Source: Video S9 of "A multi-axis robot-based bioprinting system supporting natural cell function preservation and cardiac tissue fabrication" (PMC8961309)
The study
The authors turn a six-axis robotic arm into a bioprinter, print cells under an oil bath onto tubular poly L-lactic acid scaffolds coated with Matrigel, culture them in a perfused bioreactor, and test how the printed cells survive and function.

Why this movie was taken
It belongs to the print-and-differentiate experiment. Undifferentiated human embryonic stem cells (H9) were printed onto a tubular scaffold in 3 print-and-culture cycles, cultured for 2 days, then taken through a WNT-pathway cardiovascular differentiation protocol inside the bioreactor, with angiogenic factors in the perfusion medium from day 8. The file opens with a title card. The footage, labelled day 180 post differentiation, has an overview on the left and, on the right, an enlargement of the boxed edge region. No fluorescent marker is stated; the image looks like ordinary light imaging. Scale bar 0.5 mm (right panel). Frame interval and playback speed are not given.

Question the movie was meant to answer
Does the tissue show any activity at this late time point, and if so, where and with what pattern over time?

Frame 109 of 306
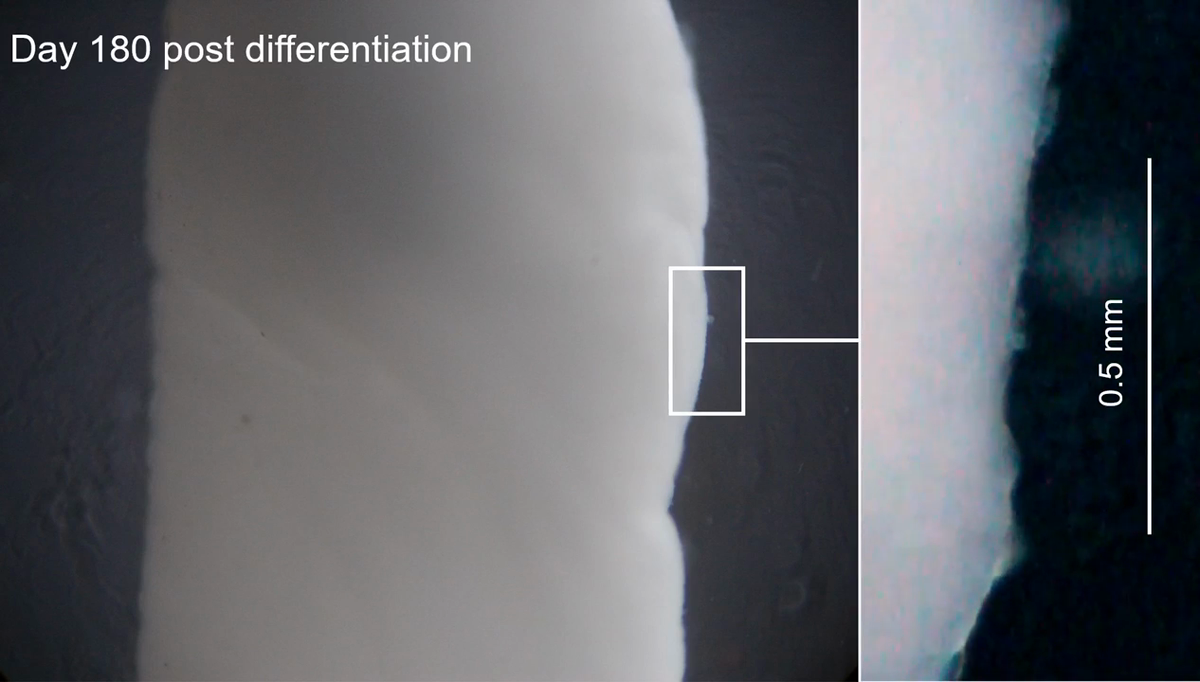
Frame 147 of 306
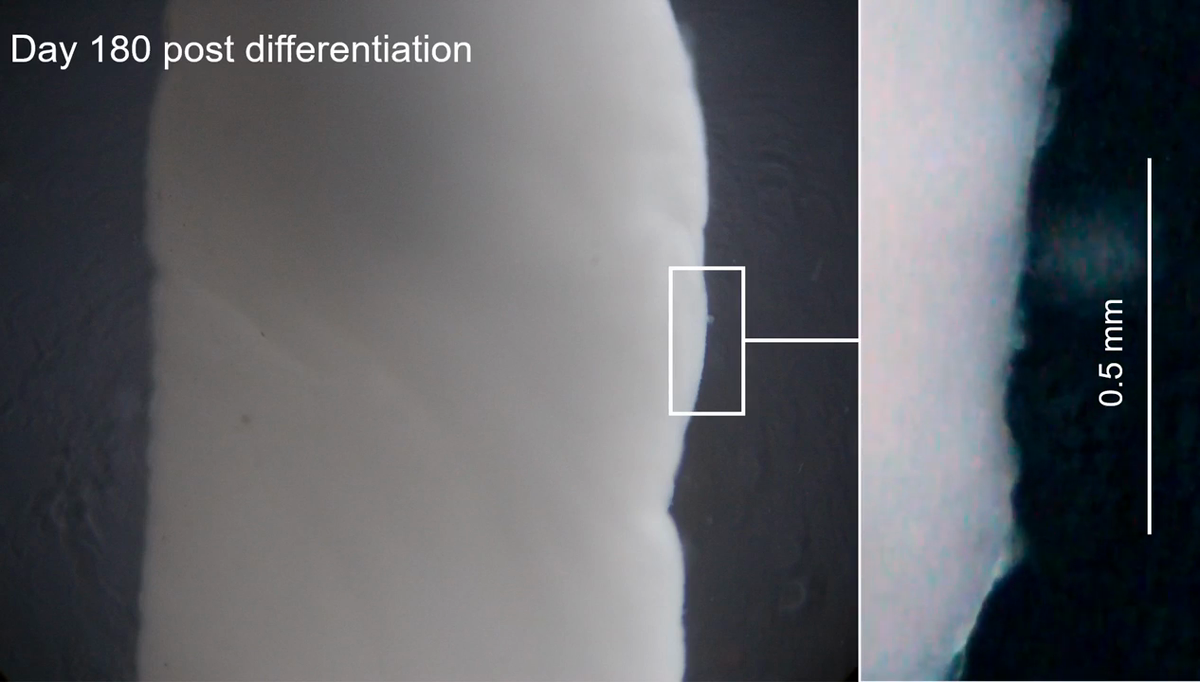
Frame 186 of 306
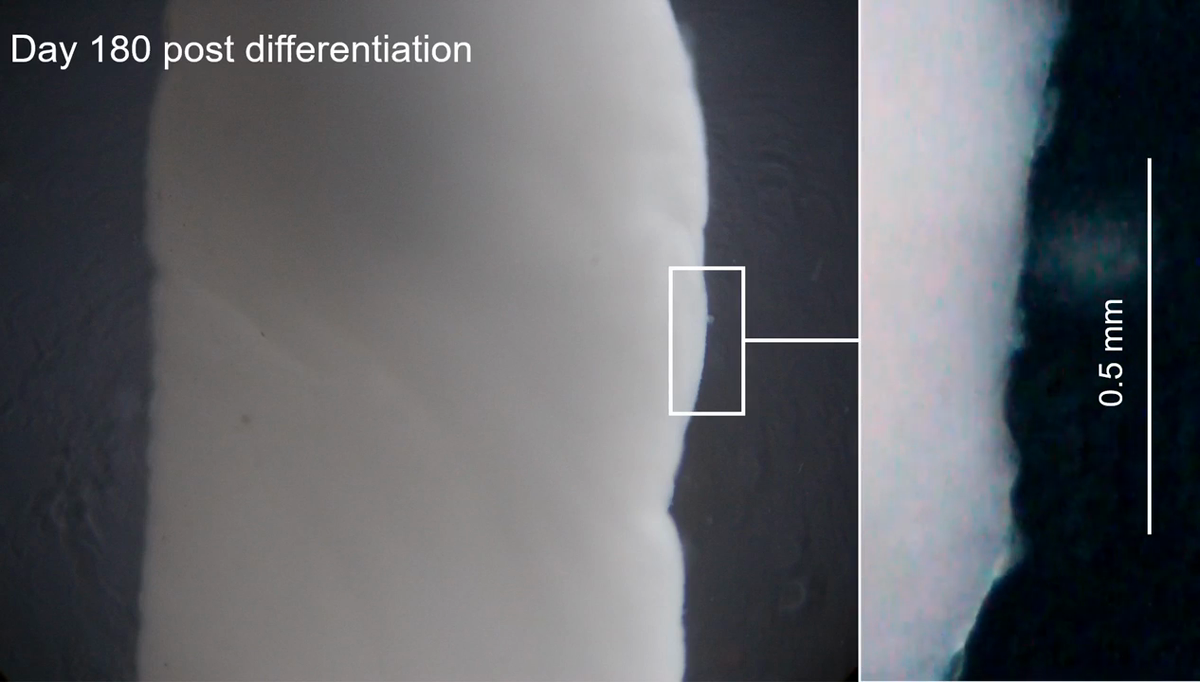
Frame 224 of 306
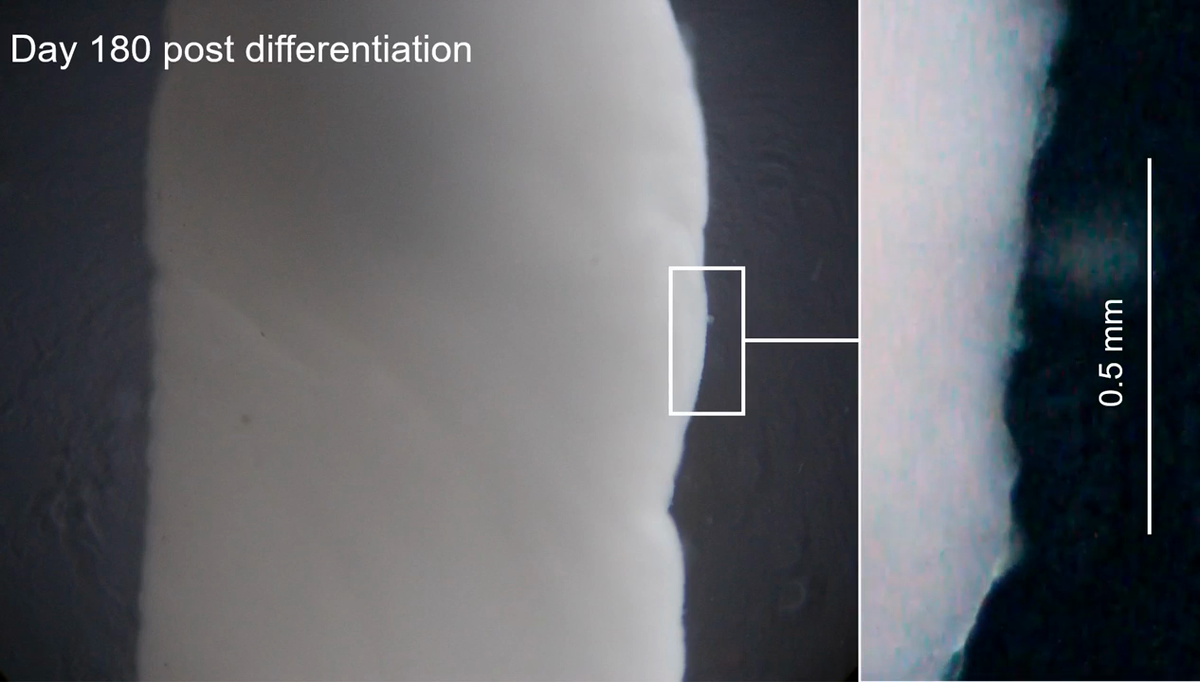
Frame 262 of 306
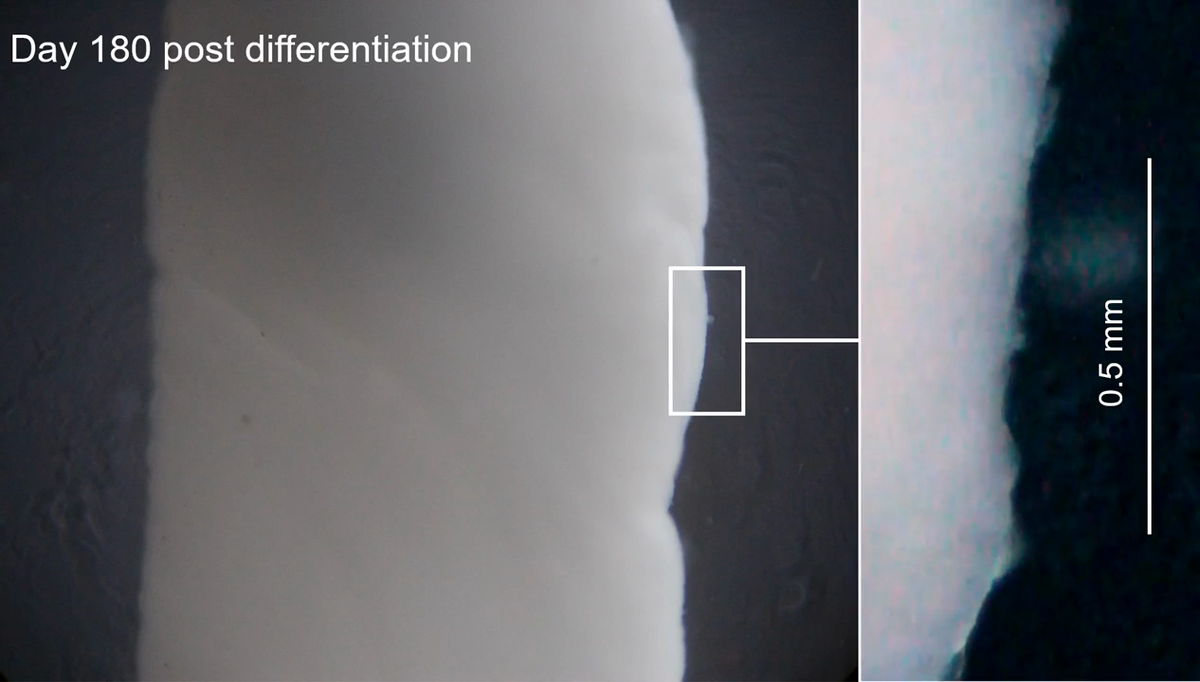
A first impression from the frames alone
One beat is missing from an otherwise near-regular rhythm, and the next arrives on schedule. My frame-by-frame notes put beat onsets near frames 73, 126, 237 and 294, giving intervals of 53, 111 and 57. The long gap is almost exactly twice the mean of the others (about 55). If the rhythm had held, a beat would have begun near frame 181-182 and been close to its peak at frame 184. Frames 175, 184, 186, 192 and 201 instead show the resting outline, and nothing above about 1 micrometre was found in the gap. A pause near a whole multiple of the basic cycle is what exit or conduction block between a steady pacemaking site and the muscle would give. Sinus arrest followed by restart has no reason to give that ratio. In six-month-old tissue, stromal cells or matrix between pacemaking and working cells could weaken coupling, but this is inference. With only three intervals, chance timing cannot be excluded. A mechanically silent beat, with excitation but too little calcium release, would look the same.

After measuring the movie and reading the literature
One long pause between heartbeats in old tissue
In one short clip of six-month-old lab-grown human heart tissue, one of three gaps between beats is almost exactly twice the other two, but one gap cannot tell whether a beat was blocked or the tissue simply beats irregularly.

What cannot be tested comes first: whether the pacemaker kept firing. That needs voltage or calcium imaging, a view of the whole tissue and minutes of unedited video. Here there is one clip, four timed beats, three intervals, and an overview panel that is a still picture.

The observation holds. The tissue margin beats at frames 73.7, 127.1, 238.4 and 295.4, each time moving 5.3-5.6 um outward on average. The intervals are 53, 111 and 57 frames, so one of three is 2.02 times the mean of the others. In the gap a beat-shaped template gives -3 to -4% of a beat at frames 181-186, against 99-103% on real beats, so a normal or even one-tenth-size twitch there is unlikely. Against complete silence, a 0.3 um excursion (2.6 sd) at frames 177-178 appears in several, not all, margin segments; it comes early and ends at a possible codec refresh, and I leave it unresolved.

The gap shows no recycled frames, and duplicate-frame cadence is regular from 117 onward, but a cut made before frame-rate conversion would not show. The file is not clean elsewhere: frames 49-59 carry a blocky, beat-like outline that jumps to rest at frame 60. If that were a beat in continuous time, it would come only about 30 frames before the next and spoil the regular rhythm; more likely the decoding is stale or the clip was cut.

A blocked impulse from a steady pacemaker is therefore possible but undecided. The ratio favours it: an arbitrary pause would fall this near a whole multiple about one time in eight. Against that stand a single event, two short intervals that differ by 7%, and the same protocol at day 12 (S8), where intervals of 113 and 81 frames have a ratio of 1.40. S8 is weak evidence, since 3:2 of an unseen 39-frame interval would fit to 7%. Printed, already differentiated cells show no skip in S6 (23 intervals) or S7 (two). I put ordinary irregular beating at about 50%, missed capture at 35%, an editing effect at 10% and silent excitation at 5%.

The paper says only that contraction lasted at least six months; I found no rate, trace or pause in the passages read, in Fig. 5 or in the supplement legends. The image of Fig. S16 could not be displayed. Isolated long pauses are known in mouse cultures, and pauses at multiples are read as exit block in dog sinus node disease from day-long recordings. What is left as new is the setting alone.

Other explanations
1) Missed capture (exit or conduction block, pacemaker running on), including beats elsewhere that do not reach this margin: about 35%. For: ratio 2.016; normal beat otherwise absent from all six segments. Against: 1 event; no pacemaking site or block seen; S8 shows no clear doubling; the overview is a still, so a beat elsewhere is untestable.
2) Excitation with little or no contraction: about 5%. For: a twitch under about 10% of a beat is not excluded; an unresolved 0.3 um excursion at 177-178. Against: no response at 181-186; no beat-size alternation among 4 beats.
3) Editing or codec effect on the gap: about 10%. For: frames 49-59 are discontinuous or wrongly decoded; cadence irregular at 90-117; pre-conversion cuts would leave no trace. Against: no repeated frames, regular cadence and smooth drift through the gap.

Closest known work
Nearest: PMC9541716 (opened): murine cardiomyocyte cultures; intervals fluctuate irregularly with longer pauses, one isolated interval of 6.07 s. Same: isolated long pause in spontaneous culture. Differs: mouse, electrical, long record, not shown as a multiple.
PMC11099791 (opened): dog sinus node disease; intervals near multiples of the shortest (660, 1336, 2633 ms) read as exit block. Same: the doubling argument. Differs: in vivo, 24-hour ECG, many intervals.
PMC8178324 (opened): human ES-derived clusters, interval spread from video; no skipped beat in the passages read.
PMC6864514 (opened): engineered pacemaker spheroids often fail to drive neighbouring rat myocytes; calcium maps. 
PMC8920264 (opened): pacemaker site moves in stem-cell cardiomyocytes; 'quiescent period' there is not a pause.
PMC6773847 (opened) and PMC4735644 (opened): beat variability and rate adaptation; nothing on skipped beats in passages read.
PMC3697086 (Mandel 2012, beat rate variability in human ES/iPS cardiomyocytes): not available.
Left as new: only the setting, a six-month printed human tissue, with one pause.

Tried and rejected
Small twitch near frame 182: not found; the 177-178 excursion (0.3 um, 2.6 sd) is left unresolved, not dismissed. Looped or copied frames: none. Duplicated display frames changing the ratio: no, 2.02 either way. Larger beat after the pause: not evident. Frames 49-59 as a fifth beat: not usable, stale or discontinuous. Beat elsewhere in the overview: impossible to test, it is a still. S8 as a second doubling: ratio 1.40, not a doubling, though 3:2 is not excluded.

